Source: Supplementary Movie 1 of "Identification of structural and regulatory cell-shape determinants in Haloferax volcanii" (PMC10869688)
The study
The authors look for proteins that control cell shape in the archaeon Haloferax volcanii, which can grow as rods or as flat disks. They combine mutant screens, proteomics, gene deletions and live-cell imaging. One candidate is volactin (HVO_2015), a protein similar to actins.

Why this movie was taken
To follow volactin in living cells and compare its position with the division site. Volactin is fused to msfGFP and expressed from its native promoter. The supplement describes a strain that also carries FtsZ1-mApple, a marker of the division ring. The frames show one field: cells are dark in phase contrast, with fluorescence overlaid on a black-red-yellow-white scale, brighter meaning more signal. Only one fluorescence colour scale is evident; it is probably volactin, but no label says so, and whether FtsZ1 is displayed is unsure. No drug treatment is mentioned. There are 79 frames; no clock is printed and the frame interval is not given. Scale bar 5 µm.

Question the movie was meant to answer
Where is tagged volactin in the cells, does its signal change over time, and how does it relate to the division site?

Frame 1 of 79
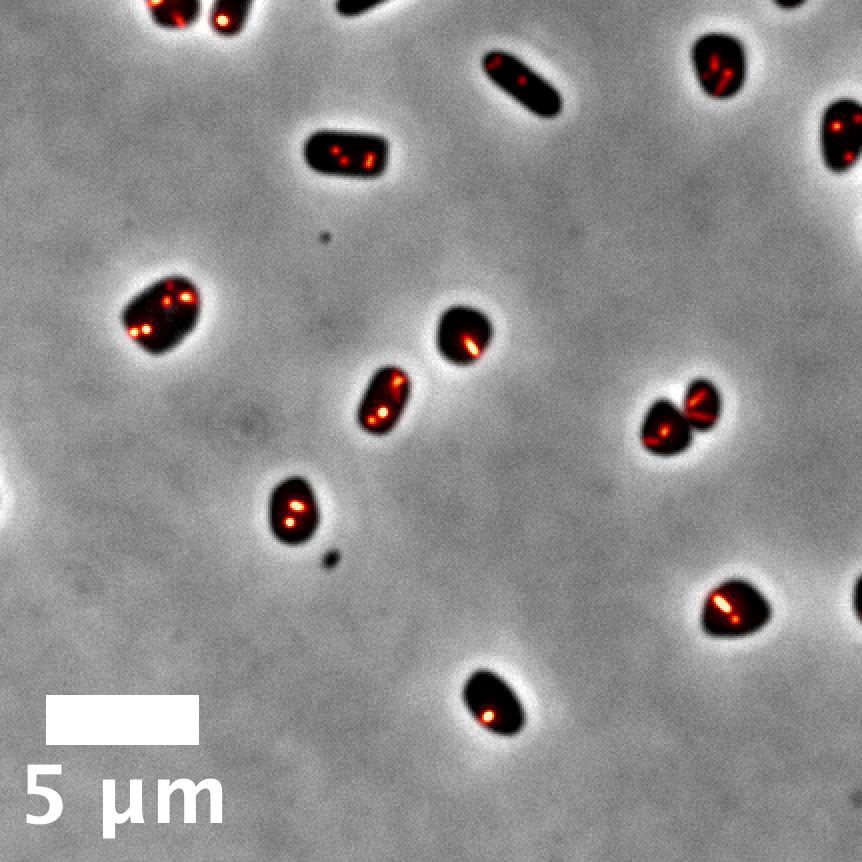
*Haloferax volcanii* is a salt-loving archaeon that has an S-layer envelope rather than a peptidoglycan wall, and it switches between rods and flat disks. Actin-family proteins generally bind ATP and assemble into filaments that can grow and shrink, so volactin is a candidate for an internal polymer that helps set this shape. Division is a separate job, in which FtsZ1, a tubulin relative, forms a mid-cell ring with partner proteins. The movie asks whether volactin assemblies persist or turn over, and whether they gather where the cell divides.

At the start the population is mixed, with rods about 1.1–1.5 µm wide beside rounder, plate-like or angular cells about 1.5–2.7 µm across. The signal, probably volactin-msfGFP, is concentrated in compact foci and short straight rods, while much of each cell interior stays dark, as expected if much of the protein is assembled. Cells differ: some hold one bright focus or bar, others several dimmer pieces. A focus could be a short polymer, a cluster or a filament seen end-on; in the study's companion 3-D movie, some foci seen from above are filaments standing through the depth of the cell.

The assemblies lie near ends, along edges or in the interior, with no consistent mid-cell band, so they do not resemble a division ring. Two touching cells, possibly recent sisters, each contain separate assemblies, and none clearly spans their junction. One frame cannot show turnover.

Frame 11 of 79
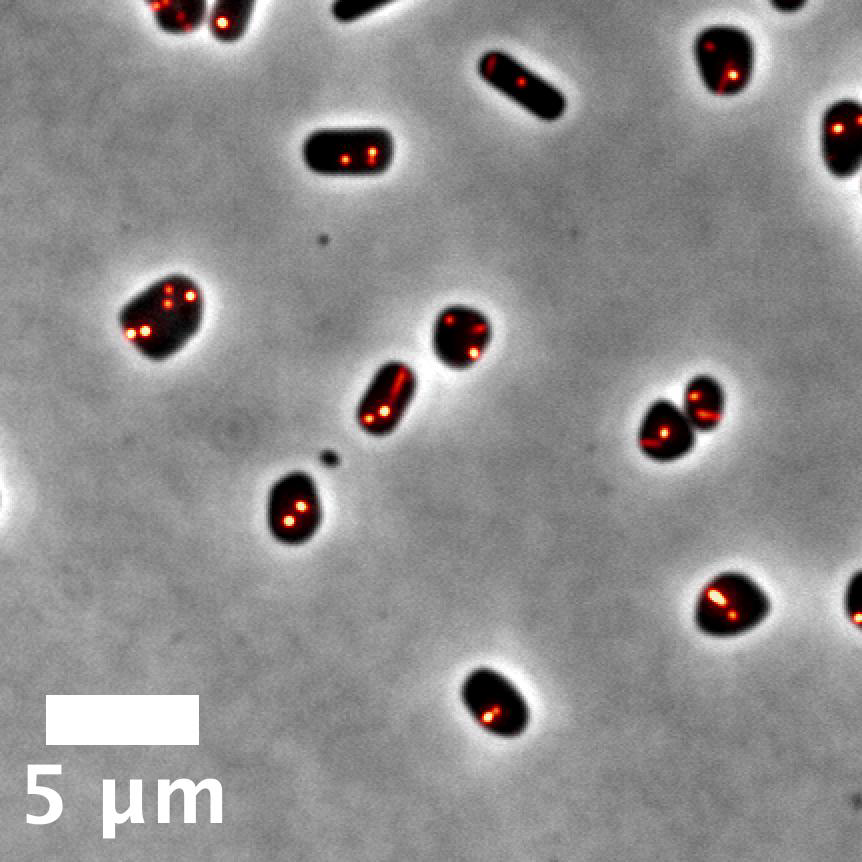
Volactin assemblies are being remodelled inside single cells while others nearby stay put, so dynamic and stable forms coexist. In the small round cell, the bright bar at the edge shortens to a focus as new, dimmer foci appear elsewhere. Subunits released from the bar may be feeding the new assemblies, though fresh synthesis or polymers tilting into focus could also contribute.

In the short rod beside it, the patch at one end shrinks, then a thin straight filament appears from that end along the cell's long axis. Meanwhile, the bright focus near the opposite end barely moves, so whole-cell rotation is unlikely. The horizontal rod loses one dim focus, while the large plate-like cell keeps most of its foci in place.

Several cells enlarge slightly, so they are alive and growing during this remodelling. No cell visibly constricts, and no persistent mid-cell band forms, so these changes do not appear tied to division.

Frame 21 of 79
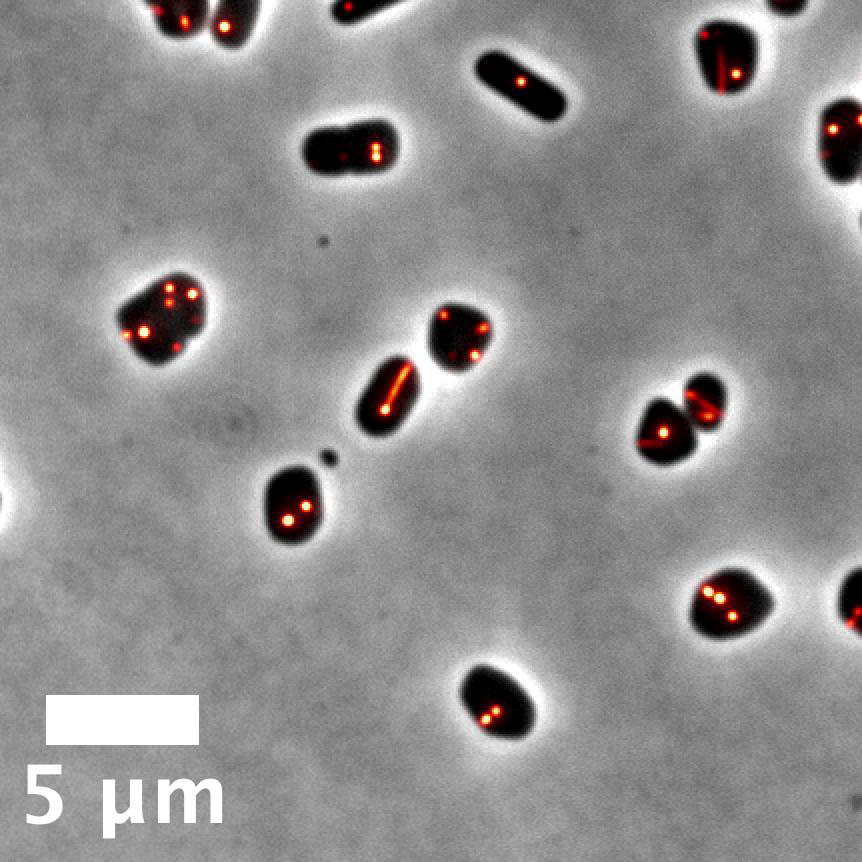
Division is now starting in at least one cell, and volactin does not gather where it happens. The horizontal rod pinches near its middle late in the interval, while the dim focus close to that site fades and the paired foci in one half persist. An FtsZ1 ring would be expected at this furrow, so the lack of a band supports reading the displayed signal as volactin. If this distribution holds, one daughter would inherit most of the visible polymer. The large plate-like cell also indents on one side, perhaps an early one-sided furrow, with only faint new foci nearby.

Remodelling continues in cells that are not constricting. In the short rod, the filament brightens and reaches the persistent inner focus as the focus nearer the opposite end disappears, consistent with subunits being redistributed into a growing polymer or bundle. In the tapered cell, the thick bar resolves into two foci, probably by breaking or partly disassembling. In the slanted rod, the short bar across one pole swings to point along the cell toward the central focus, then vanishes as that focus becomes about four times brighter. Polymer may be passing from one assembly to the other, or the filament may be turning until it stands end-on.

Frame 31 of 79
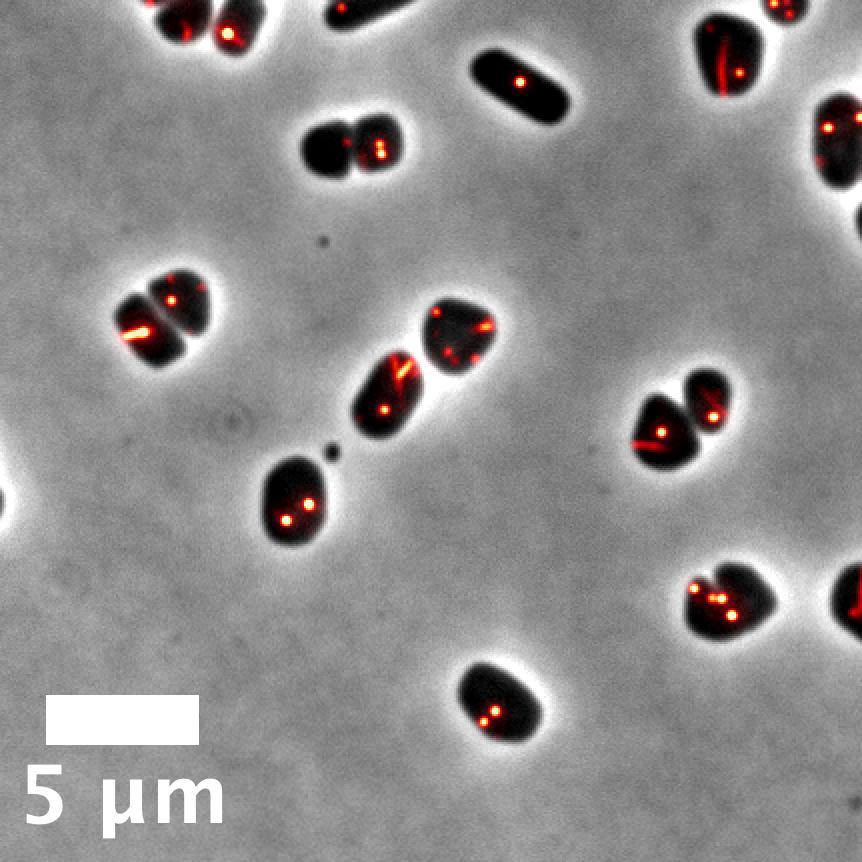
Two divisions advance, and neither builds a volactin band at the furrow. The plate-like cell's indentation is joined by a notch on the opposite side, and the two meet in a cleft right across it, leaving two daughters that each inherit volactin. In one, the bright focus and its edge neighbour merge into a short bar; in the other, a cluster of foci dwindles to one bright spot. The horizontal rod is almost cut through, with its paired foci still in one half and the other nearly empty, so inheritance is uneven. A dim focus reappears near its furrow, about half a micrometre from where the earlier one faded, so it may be a new assembly or the old one moved; it ends beside the cleft as a spot rather than a ring. The tapered cell now cuts in from one side, close to existing foci.

In the short rod, the filament withdraws from the inner focus, which stays put, and becomes a shorter, brighter bar near the pole, with thin strands finally splaying beside it. Loss of subunits at the inner end plus bundling could explain this.

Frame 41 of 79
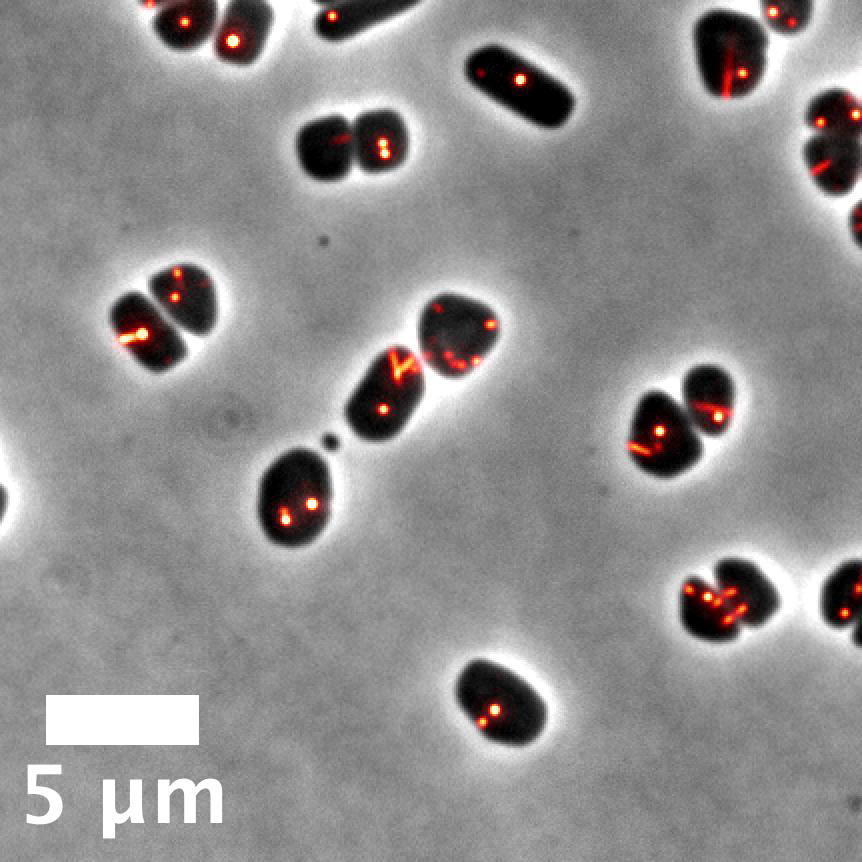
Volactin now switches between foci and filaments in several cells, including near a furrow. In the tapered cell, the one-sided furrow deepens and a second notch opens opposite, while the innermost focus and part of its neighbour give way to several short filaments around the closing plane and other foci persist. These filaments are separate pieces lying mostly across the plane rather than along it, so they do not resemble a ring, but this division does occur amid abundant polymer. Chance proximity is as plausible as a role in cutting.

In the horizontal rod, the nearly empty daughter turns the dim focus beside its cleft into a faint filament pointing inward. Uneven inheritance therefore does not prevent assembly there, probably from inherited or newly made subunits.

In the short rod, the splayed strands become a cross and then a V near the pole, suggesting filaments that pivot, grow and shrink around a shared site; its inner focus stays fixed. The slanted rod also keeps its central focus, so stable assemblies persist. A cell at the field edge constricts too, without a volactin band.

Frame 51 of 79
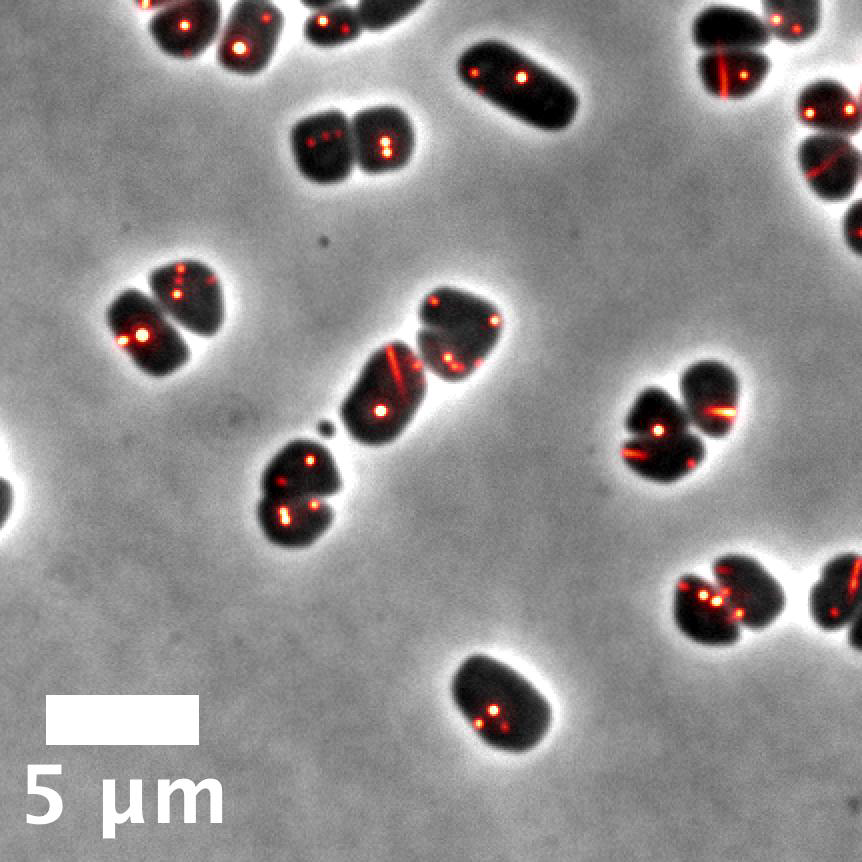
Several cells now divide almost together, and their furrows still form without a volactin band. The oval cell beside the short rod notches right beside one of its bright foci, then on the other side, as a new focus brightens in the nearly empty half, so both prospective daughters hold polymer. The cell at the upper edge cleaves across a filament lying roughly perpendicular to the furrow: the filament's faint tip still reaches through the narrowing waist late in the interval, with most polymer in one half and the other almost dark. A volactin filament in the plane thus does not prevent ingrowth. In the larger cell of the right-hand pair, the waist forms beside an existing focus. The round cell touching the short rod begins to cleave from one side, its foci still near the edge.

Elsewhere, polymer keeps changing form. In the sparse daughter of the horizontal rod, the filament first extends across the cell, then becomes a row of dim foci, consistent with fragmentation or partial depolymerization. In the short rod, the V gives way to one longer, straight filament, yet its inner focus hardly moves. Some bright foci thus outlast thin filaments, perhaps as denser, anchored or end-on assemblies.

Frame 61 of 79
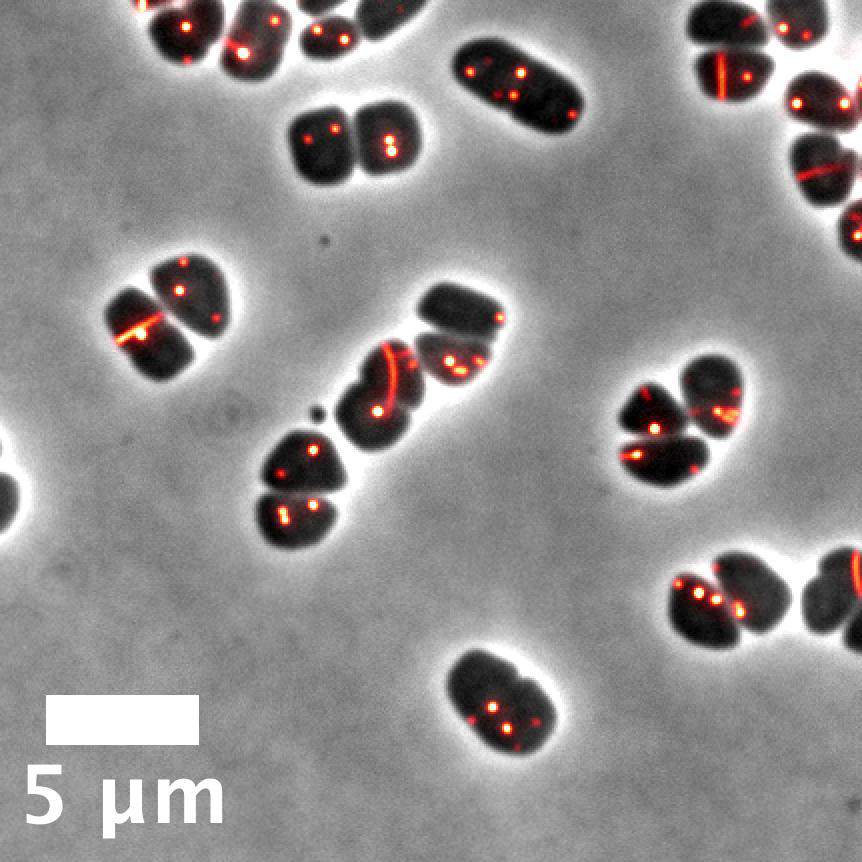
Volactin again lies across a closing plane, now in the short rod, and still forms no ring. The filament lengthens from the pole until it nears the fixed inner focus; the cell then pinches abruptly on both sides, and the filament runs bowed through the waist along the long axis. It was there before constriction was visible, so the ingrowing envelope is probably bending it, and a polymer lying across the plane does not block furrow onset.

One plate-cell daughter grows a filament across its mid-region beside its steady focus. This is the most band-like assembly so far, but that cell shows no clear furrow. Conversely, the lowest oval cell notches opposite its main foci. The slanted rod, now nearly 1.9 µm wide against 1.1 µm at the start, gains several foci, some near its emerging waist, so proximity varies.

Both cells next to the short rod have cleaved, each daughter keeping polymer. The horizontal rod's sparse daughter consolidates its row into two foci. In the upper-edge cell, the filament tip withdraws from the closed boundary, and the sparse half then shows a dim spot close to where it crossed and later a faint filament. The spot could be a tip fragment or new assembly; either way, uneven inheritance can be made up.

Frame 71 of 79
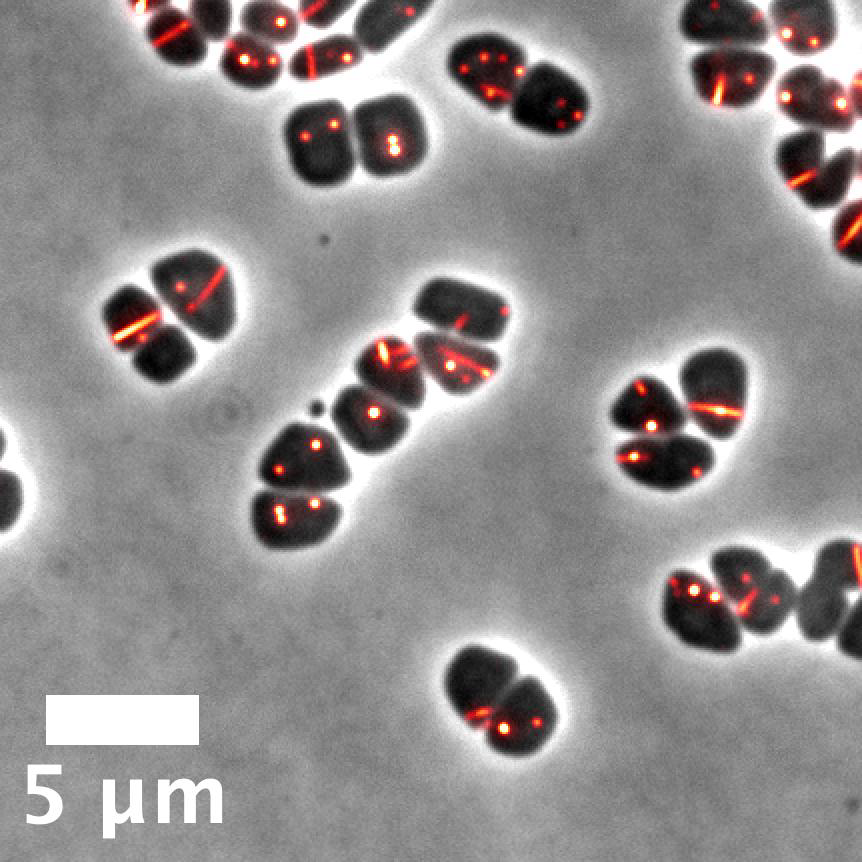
Cells finish dividing while volactin polymer is cleared from, or left beside, the closing plane. In the short rod, the filament threading the waist bends further as the envelope closes, then straightens wholly inside one daughter and breaks down into short bars near the pole. The other daughter keeps only the old fixed focus, so the filament was probably displaced or depolymerized at its inner end rather than cut into two visible pieces. A right-edge daughter does the same: a filament crossing its one-sided cleft ends as a shorter bar on one side.

The band-like filament in the plate-cell daughter, which I noted without a furrow, did precede one: the cell cleaves just alongside it, leaving the filament parallel to the new boundary in one daughter and the other nearly empty. Its offset argues against a contracting ring, though not against a spatial link. The bright focus beside it shrinks to a faint spot as cleavage ends while the filament stays, so here the filament outlasts the focus. The slanted rod and lowest oval cell also cleave, with foci or short bars near their junctions but no ring.

The tapered cell's sparser daughter notches again on its far side as a focus opposite stretches into a bar pointing toward the notch. Other assembly has no visible furrow yet: the plate cell's other daughter grows an edge filament inward as its foci dim, suggesting subunit redistribution, while the horizontal rod's daughters keep theirs steady.

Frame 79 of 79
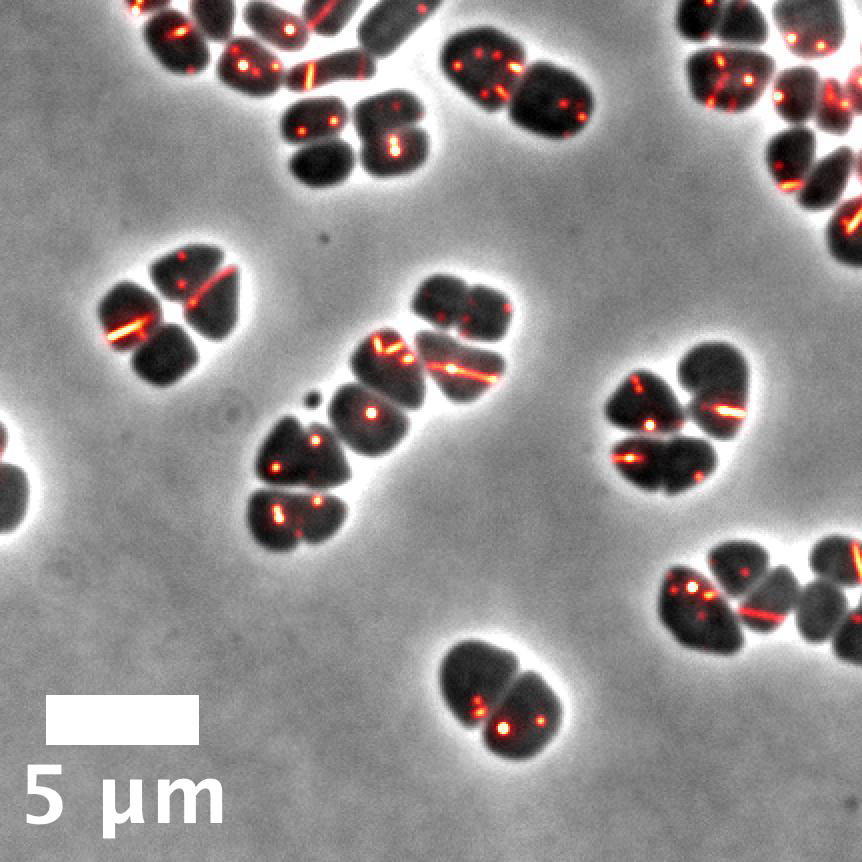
A further wave of division sweeps through the microcolonies, and volactin again forms no ring, though filaments sometimes lie close to where a furrow falls. The plate cell's other daughter holds its straight filament for most of the interval, then cleaves rapidly alongside it. The filament bows along the new boundary in one daughter while the foci go to the other. The smaller cell of the right-hand pair also starts to notch to one side of, and nearly parallel to, its long filament. Volactin and the plane may therefore share a spatial cue, although coincidence remains possible: a narrow cell near the upper edge keeps a filament straight across it without constricting, and the upper-edge daughter's spanning filament breaks into two pieces with no furrow.

Other cells cleave without one. The horizontal rod's sparse daughter cuts in from one side, and both foci pass to one half, leaving the other nearly empty. Its sister then follows with its paired foci off the furrow. In the tapered cell's daughter, the bar swings away from the closing plane and ends as a long filament inside one new cell.

Beside the short rod's daughters, one cell's filament swings until it runs through the bright focus and across the cell, without constriction, while its sister pinches beside a short bar that is breaking into dim foci. Volactin thus remains dynamic, and a visible assembly at the furrow is not needed for division.

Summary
*Haloferax volcanii* cells grow and divide while the displayed protein, probably volactin, moves between compact foci and straight filaments. No frame interval is given, so times are frame numbers; most clusters double in area in roughly 45–60 frames. At frame 1, rods and rounder plates hold mostly foci and short bars. By frame 11, assemblies in some cells shorten or appear while neighbouring ones hold still, suggesting that dynamic and stable pools coexist. In the short rod, a filament extends to a fixed focus (frame 21), retracts to a bar (31), forms a V (41), lengthens again (51–61) and breaks into short bars after division (71–79). Its inner focus persists throughout. Rods widen as they lengthen: the slanted rod goes from 1.1 to 1.9 µm wide and 3.2 to 4.7 µm long before it divides (1–59).

Furrows appear from about frame 21, often from one side first. The plate-like cell and horizontal rod have split or nearly split by frame 31, more cells cleave at 51–71, and second divisions reach many daughters by 79. In other work FtsZ1 recruits division proteins and FtsZ2 acts in constriction (PMC8187382); no such ring is visible here. Daughters often inherit unequal polymer, and some later assemble their own.

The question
The movie answers partly. Volactin lies in foci and filaments near edges and poles and in the interior, and its signal clearly changes: filaments grow, shrink, pivot and fragment within single cells, while many foci persist. Subunit exchange is likely but not measured, and tilting could explain some changes. The displayed signal rises with cell growth and about triples per area in the slanted rod, which suggests new synthesis, but clipped bright foci make this rough. Volactin forms no ring at the furrow: the horizontal rod pinches with its bright foci off-site (21–41), and filaments run through the closing plane in three cells (upper-edge about 44–51, short rod 61, right-edge daughter 61–67), each remaining visibly on one side. Other filaments lie beside new boundaries (71, 79). The movie's legend reports a lack of overlap with tagged FtsZ, but FtsZ1 cannot be distinguished in these frames, so the two proteins cannot be compared directly here.

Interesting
1. Both plate-cell daughters carried a straight filament before cleaving parallel and close to it (frames 55–79), and the smaller cell of the right-hand pair starts to do so by 79. A shared spatial cue could place both, or the filament could bias the plane. Confidence is low: three cells cut across their filaments instead, and other spanning filaments precede no division by 79. Two-colour imaging of many divisions, and FtsZ1 placement in a volactin deletion, would test it.

2. Some foci outlast filaments and division; the short rod's focus stays from frame 1 to 79. Others do not: the plate daughter's focus fades beside a lasting filament (68–72). The study's 3-D movie shows that some spots seen from above are filaments standing through the cell, and its legend says tips bind the membrane, so a lasting focus may be an upright anchored filament. Dense bundles or tag-induced aggregates are alternatives; a related haloarchaeal actin, Salactin, shows dynamic instability, but its GFP fusion was not dynamic as the only copy (PMC10746226). Three-dimensional time-lapse, photobleaching recovery and a second tag could separate these.

3. Several daughters divide roughly at right angles to the previous cleft, making four-cell clusters (plate cell, 31 to 79). Plane selection may follow the daughter's long axis or remember the last division. The pattern is fairly clear but the mechanism is unknown. Confining cells in shaped microchambers while tracking FtsZ1 would distinguish geometry from memory.

